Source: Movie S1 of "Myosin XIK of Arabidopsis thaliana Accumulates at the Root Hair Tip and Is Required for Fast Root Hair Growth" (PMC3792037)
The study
The authors compare growing root hairs of wild-type Arabidopsis thaliana seedlings and of xik mutants, which lack the motor protein myosin XIK, using live-cell markers for vesicles, membranes, actin and signalling proteins.

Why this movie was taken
To follow one vesicle marker over time in both genotypes. Two root hairs are shown, one above the other: wild type (Col-0) on top, xik (the xik-3 knockout) below. Both express YFP-RabA4b from a 35S promoter. RabA4b is a small GTPase that labels a set of vesicles thought to be secretory; brighter grey means more YFP signal. Images are widefield epifluorescence (63x oil objective), one every 5 s, played at 10 frames per second (50 times real speed). The file has 180 frames, so about 15 min if every time point is included. Expression level varies between hairs, so absolute brightness should not be compared between panels. No clock or scale bar is visible in the frames supplied.

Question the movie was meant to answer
Where is the YFP-RabA4b signal in each root hair, how does it behave over time, and does this differ between wild type and xik?

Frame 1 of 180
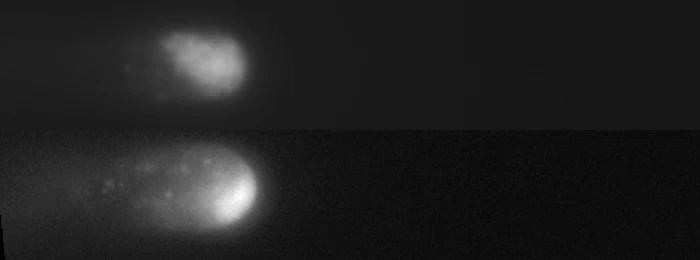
Each root hair is a single epidermal cell that lengthens only at its dome, where secretory vesicles fuse to add membrane and wall material. From other work, actin cables and class XI myosins drive streaming along the shank and help bring vesicles toward the tip, while fine actin, calcium, ROS and Rab GTPases keep delivery focused there; membrane is also retrieved by endocytosis. RabA4b marks a trans-Golgi-related compartment that gathers at the tip of expanding hairs and disperses when growth stops. The movie asks whether losing one motor, XIK, changes where this pool sits or how steadily it is held.

Both hairs already have a polarized RabA4b pool, so XIK is not strictly required to form one. In wild type, the pool fills most of the dome and reaches back further along one flank, with only faint spots behind it. In xik, the signal peaks against the apical edge, off to one side, and fades into the subapical cytoplasm, where separate puncta, probably individual endosomes or TGN bodies, stand out. Widefield blur merges single vesicles into a haze. These shapes may be momentary, and one frame cannot show growth; advance of the dome and persistence of the pool will test both.

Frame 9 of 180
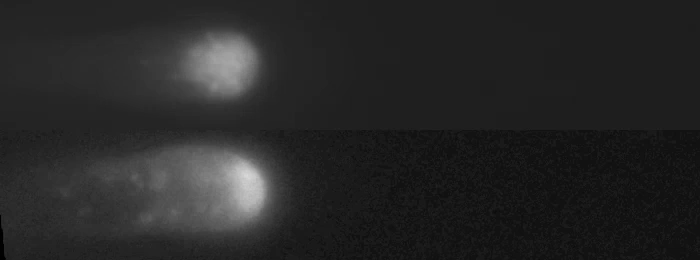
Both hairs are growing: each dome moves forward by a similar, small amount over about 40 s, so the xik hair still delivers enough wall and membrane to extend without this motor. What differs is how steadily RabA4b is held. In wild type, the rearward extension along one flank is gone within about 15 s, leaving a compact pool that fills the dome throughout while its rear edge keeps changing shape.

In xik, the apical cap stays on one side, then fades into a diffuse haze by 20–25 s, and within another 10 s it gathers again on the opposite flank before spreading across the apex. Puncta remain distinct during the haze, so a focus shift alone is an unlikely cause. This is probably too fast for new synthesis; existing vesicles may be scattering and regathering, or RabA4b leaving and rejoining membranes. Subapical puncta also change position between frames, so some motility persists, perhaps through other class XI myosins. One such episode does not yet establish a genotype difference.

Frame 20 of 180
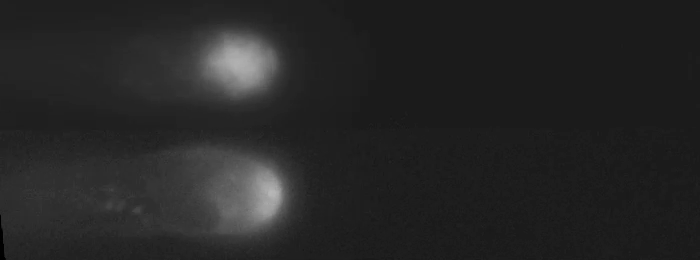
Both hairs keep growing, each dome advancing by a similar amount over about 55 s, and both hold RabA4b at the apex throughout. The xik cap shifts slightly from flank to flank but never disperses, so the earlier fade has not yet proved to be a repeating defect.

In xik, a sharply bounded, signal-poor compartment becomes visible just behind the apical cytoplasm. Its smooth, concave front and the thin rim of cytoplasm along its sides suggest a large vacuole that excludes YFP. Puncta lie mainly in this rim while it is clear, then reappear in a cluster farther back as the boundary becomes uneven. The vacuole may be moving or reshaping, though a focus shift could also expose it.

In wild type, the pool sends a wedge rearward, then regains a compact shape within about 20 s. This second episode fits vesicles circulating out of the apex on returning streams, although individual vesicles cannot be followed.

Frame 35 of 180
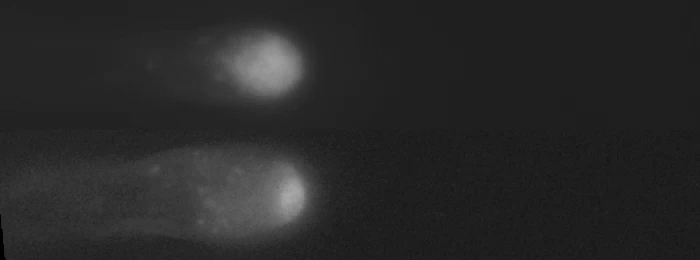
The xik hair loses and rebuilds its RabA4b focus a second time, so I would now treat unstable retention as a recurring behaviour of this hair. Its cap swings to one flank by about 35 s, weakens and shifts toward the other by 50 s, and within the next 5 s opens into an apical haze that lasts about 20 s. A compact cap then re-forms at the centre of the apex in a single 5 s step. Puncta stay distinct for at least the first 10 s of the haze, and the dome edge stays visible, so a focus shift is unlikely to explain the onset. Recovery this quick fits nearby vesicles crowding together, or RabA4b rejoining membranes, rather than new synthesis.

Wild-type RabA4b fills the dome throughout; only its rear margin tapers and rounds again, with faint spots behind it, consistent with continuing recirculation.

Both domes advance by nearly the same distance over about 75 s, so this brief loss of focus does not visibly halt xik growth. Vesicles already docked, or still present in the haze, could sustain it. Xik puncta still move, clustering along one flank during the haze, perhaps on an actin cable.

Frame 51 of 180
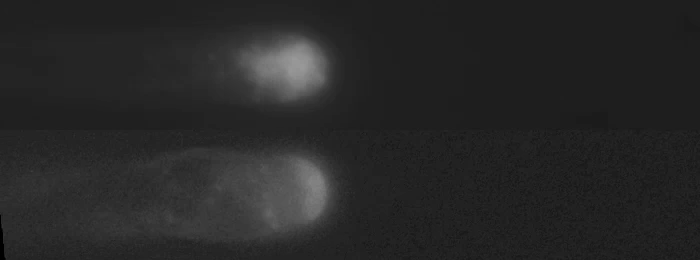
The xik hair goes through a third round of gathering and losing its RabA4b focus, which strengthens the case for unstable retention in this cell. The cap deepens to its strongest within about 15 s, swings onto one flank by about 55 s, and is a weak haze 10 s later. By the end it has only partly recovered, as a thin crescent along the apical edge. Bleaching may lower overall signal, but would not move the cap or make it fade and re-form.

Wild-type RabA4b also rearranges: its pool becomes lobed, stretches back along one flank, then shifts forward again. So the difference is not still versus moving; wild type reshapes a large pool that stays in the dome, perhaps because XIK-driven supply keeps replenishing it.

Both domes again advance by similar amounts. In xik, the signal-poor compartment returns with an oblique front, supporting a mobile vacuole, and puncta end up near the apex along one flank.

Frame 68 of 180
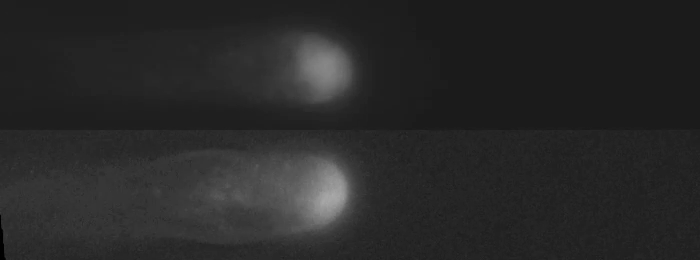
The xik hair loses its RabA4b focus twice more, then rebuilds a strong, broad cap. Its thin crescent thickens on one flank within 10 s, but by 20 s it has collapsed into a faint haze, while subapical puncta stand out sharply. A shift in focus might sharpen puncta, but the dome edge stays clear and the apical region keeps most of its total signal, so RabA4b has probably spread out rather than left the focal plane. The cap half recovers, fades again by 45 s, and then rebuilds over about 30 s, mainly on the opposite flank, before broadening across the apex. Xik can therefore still gather a large pool; what seems weak is holding it, probably because other myosins or streaming deliver it less evenly.

Wild-type RabA4b cycles between rounded and tailed shapes, ending as a shorter pool with a flattened rear margin. Its size varies too, but the dome never empties.

Xik keeps extending through both lapses, covering about five-sixths of the wild-type distance over this interval. Its slowest spell comes near the end, when the cap is already strong again, so visible RabA4b does not track growth moment by moment; a delayed effect remains possible.

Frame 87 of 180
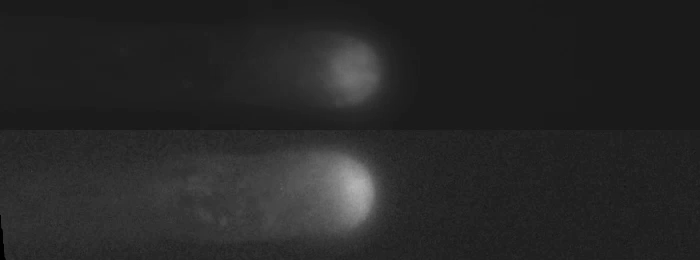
The xik hair holds its RabA4b focus through this whole interval: the cap weakens and changes side but never opens into a haze. It stays broad for about 15 s, then narrows and loses roughly a fifth of its peak, lying on one flank at about 30 s and on the opposite flank 5 s later. From about 50 s it strengthens again, and by 65 s a wide, bright cap covers the apex and lasts to the end. A step from flank to flank this fast suggests that the actin tracks or docking sites receiving vesicles shift within the dome, or that streaming pushes the pool sideways; neither is visible here.

Wild-type RabA4b streams rearward in a narrow lobe, later in a wedge along one flank, and contracts into the dome by the end. That final pool is smaller and dimmer than at the start, so wild-type content also fluctuates, though bleaching or focus could contribute.

Both domes advance almost equally over about 95 s. With the cap steadily held, xik runs at about 95% of the wild-type distance, but one interval cannot link the two.

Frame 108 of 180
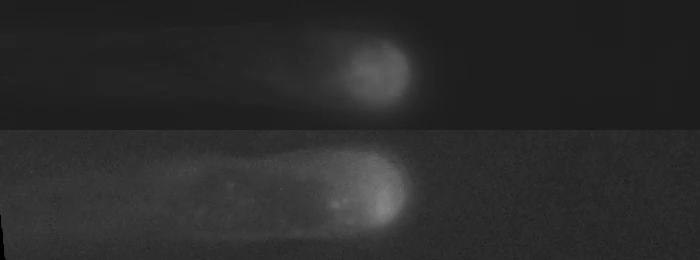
The xik hair continues to hold its RabA4b focus: a strong cap is present at every time point for about the first 90 s. It then narrows onto one flank and, within another 15 s, shrinks to a weak patch there. Retention without XIK is therefore irregular rather than always short-lived. The front of the signal-poor compartment comes into view close behind the apex while the cap is still bright, with a bright punctum between them, and the cap weakens next. That order would suit a shifting vacuole or streaming pattern disturbing the pool, although the front may simply have been hidden before, and a focus change could contribute.

Wild-type RabA4b forms an oblique lobe along one flank by about 50 s, leaving part of the apex weaker. Over the next 10 s the pool stretches rearward by nearly half its length and its peak drops by about 30%, recovering within roughly 30 s more. It then trails along the opposite flank before rounding up. So wild type also shifts sides and can briefly spread; what still distinguishes xik is how often its focus nearly disappears.

Both domes advance almost equally over about 105 s, xik marginally further, so growth continues despite these rearrangements.

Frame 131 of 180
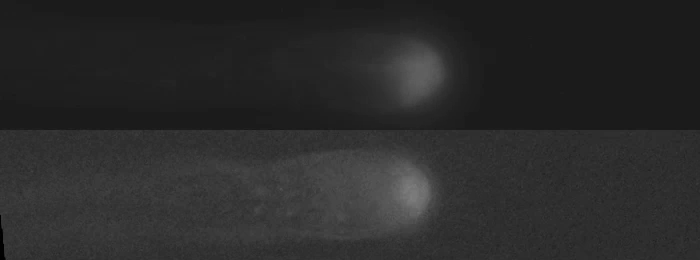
The xik hair repeatedly loses and regathers its RabA4b focus, and its growth falls behind. The weak patch spreads at once, becomes a compact cap by 20 s, and 5 s later opens into a haze that reaches back to the sharp front of the signal-poor compartment. A bright cap returns by about 50 s, broadens, and is compact again at 80–90 s. It then collapses within 5 s; a faint spot shows on one flank before a small central focus re-forms. During the two largest spreads the apical region keeps nearly all its signal, so the vesicles, or membrane-released RabA4b, scatter rather than vanish.

For about 75 s both domes advance equally, because xik starts fast; over the last 40 s it adds only about a third as much length as wild type. This qualifies my earlier view that unstable retention carries no visible growth cost. The slowing begins about 40 s in, after the first losses, and is deepest while the cap is compact and bright, before the last collapse. Poor supply could therefore act only with a delay, or something else could slow growth. In other root hairs a related GTPase, RabA1d, brightens at the tip in phase with growth (PMC4180857).

Wild-type RabA4b contracts, sends back a wedge and then a flank lobe, and shortens again without leaving the dome.

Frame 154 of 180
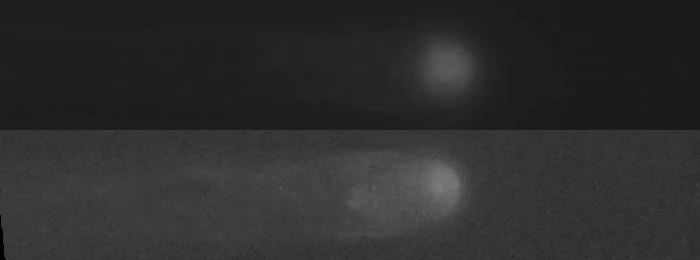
The xik hair regathers its RabA4b and recovers its growth: over about 115 s its dome advances as far as wild type's. The earlier lag was therefore temporary. Its small focus spreads into a faint crescent by 30 s, strengthens and widens along one flank by about 60 s, then condenses within 15 s into a bright, compact cap, which is held for about 35 s and weakens at the end. The focus never fully disappears at any time point, so this is another longer spell of retention without XIK.

The xik dome advances faster once the strong cap is in place, adding about half as much again per unit time as in the first half. The dome profile does not narrow with the cap, so a tight RabA4b focus need not mean a tighter zone of wall expansion. Wild type also advances somewhat more in this half, so the speed gain cannot be credited to the cap alone. The signal-poor compartment shows its curved front again at about 40 s, with puncta ahead of it in the subapical cytoplasm, yet the cap stays strong; a nearby vacuole does not always disturb the pool.

Wild-type RabA4b trails rearward, becomes lobed, then rounds up within the dome. It ends smaller and dimmer, perhaps partly through bleaching or focus.

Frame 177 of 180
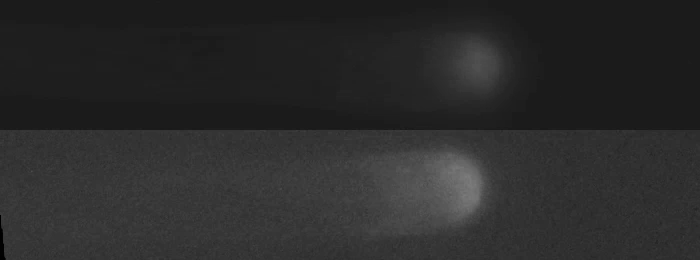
The xik hair now loses and regains its RabA4b focus in quick alternation, and its growth slows. The weak focus first becomes a compact cap within 5 s, but haze follows by 15 s and again at about 45, 55 and 85 s, each lasting only 5–10 s before RabA4b regathers, sometimes toward one flank. It ends as a wide band across the apex. Such switching fits vesicles scattering and regathering locally. From about 45 s the signal-poor compartment lies close behind the apex, with puncta at its edge and later streaks of cytoplasm along its sides. This second pairing with cap loss suggests that a mobile vacuole or altered streaming disturbs the pool, though a strong cap also re-forms while the compartment is there, so it could equally be a coincidence or a consequence.

The domes advance about equally, xik slightly ahead, until the repeated losses near 50 s; after that xik covers only about three-fifths of the wild-type distance. This is in line with the earlier lag, but again does not show which comes first.

Wild-type RabA4b swells rearward for about 25 s, later trails along one flank, then contracts into a smaller, dimmer pool that stays in the dome. Across the movie, then, xik can gather RabA4b but holds it less steadily; one hair per genotype cannot generalise this.

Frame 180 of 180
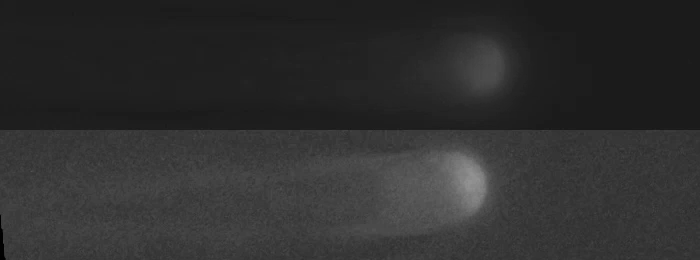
The xik hair regathers its RabA4b once more: within 5 s the broad apical band condenses into a compact cap with a distinct rear edge. Over the next 10 s the cap spreads toward one flank, then settles as a crescent along the apical edge. A jump this quick is far too fast for new synthesis and fits nearby vesicles crowding together, perhaps on rearranging actin, though a small focus shift could sharpen the cap. Thin strands of cytoplasm show again along the sides of the shank, consistent with a large vacuole behind the apex.

Wild-type RabA4b stays in the dome and changes only its rear outline. Both domes advance by a similar small amount, too little in 15 s to tell whether xik's lag has ended.

The movie closes with both hairs polarized and growing. In this pair, XIK seems dispensable for gathering RabA4b but probably helps keep the pool steady; its link to growth rate remains suggestive.

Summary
Each root hair lengthens only at its dome, where vesicle fusion adds membrane and wall; from other work, actin and class XI myosins help supply these vesicles, and XI-K itself gathers at the tips of growing hairs (PMC3432474). Over 15 min both hairs keep growing, and both slow by about a fifth to a quarter between the first and last 5 min. End to end, the xik dome covers about 88% of the wild-type distance if the panels share a scale.

Wild-type RabA4b stays in the dome throughout. Its pool repeatedly tails rearward and rounds up, and spreads back briefly at about 8.2 min. It ends smaller and dimmer; both hairs lose about two-thirds of their apical signal, probably largely through bleaching.

The xik hair gathers RabA4b against the apical edge but holds it irregularly. The cap opens into a haze or weakens sharply at about 0.4, 2.6, 4.1, 4.5, 4.9, 9.0, 9.4, 10.6, 13.0, 13.6 and 14.2 min, often regathering within 5–20 s, sometimes on the opposite flank. Longer retention occurs at about 0.7–2.2, 5–8.8 and 11.4–12.6 min. Xik growth lags mainly at about 9.7–11 min and from 13.7 min, near clusters of losses.

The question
The movie answers this partly. Location is clear: RabA4b concentrates at the apex in both genotypes. Wild type carries a deeper pool filling the dome (frames 1, 35), whereas xik more often has a shallow cap or crescent (frames 35, 131, 180), with puncta behind it (frames 1, 35, 131). A shallow, sometimes off-centre RabA4b cap also appears in the study's hair that expresses YFP-XIK (Movie S6), so this shape alone does not report loss of XIK.

Behaviour over time is the clearer difference in this pair. Measured against its slow decline, apical RabA4b fluctuates about twice as much in xik as in wild type, and falls at least 15% below trend in 28 of 180 frames against 2. During several losses the apical region keeps nearly all its total signal, so RabA4b mostly spreads out rather than disappearing. Single frames can mislead, since xik looks strongly polarized at frame 87. One hair per genotype, widefield blur and a rising xik background prevent a general conclusion or comparison of amounts.

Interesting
1. Xik growth continues through most losses of its RabA4b focus, and during the main lag it is slowest while the cap is bright. Cap strength and growth rate show no reliable correlation here, at any delay up to 1 min. Docked vesicles, or secretion not marked by RabA4b, may buffer supply. Elsewhere, loss of XI-K shortens root hairs about threefold (PMC3432474), far more than the deficit here, so shorter growth duration may matter too. Tracking RabA4b, an exocyst marker and growth in many hairs until they stop would test this.

2. A signal-poor compartment, probably the vacuole, lies closer to the xik apex around two groups of cap losses (about 9 and 14 min). At 9 min its front is seen just before the cap weakens, but strong caps also occur with it nearby (about 11.6 and 14 min). It might displace the vesicle pool, or merely accompany a change in streaming. Confidence is low. Confocal imaging with tonoplast, RabA4b and actin markers would establish the order of events.

3. The xik cap can disperse or re-form within one 5 s interval while the dome outline hardly changes. Wall expansion may therefore average over many such switches. Confidence is moderate for the observation, low for the explanation. Faster imaging, with bleaching of the cap, would separate vesicle scattering from RabA4b leaving membranes.

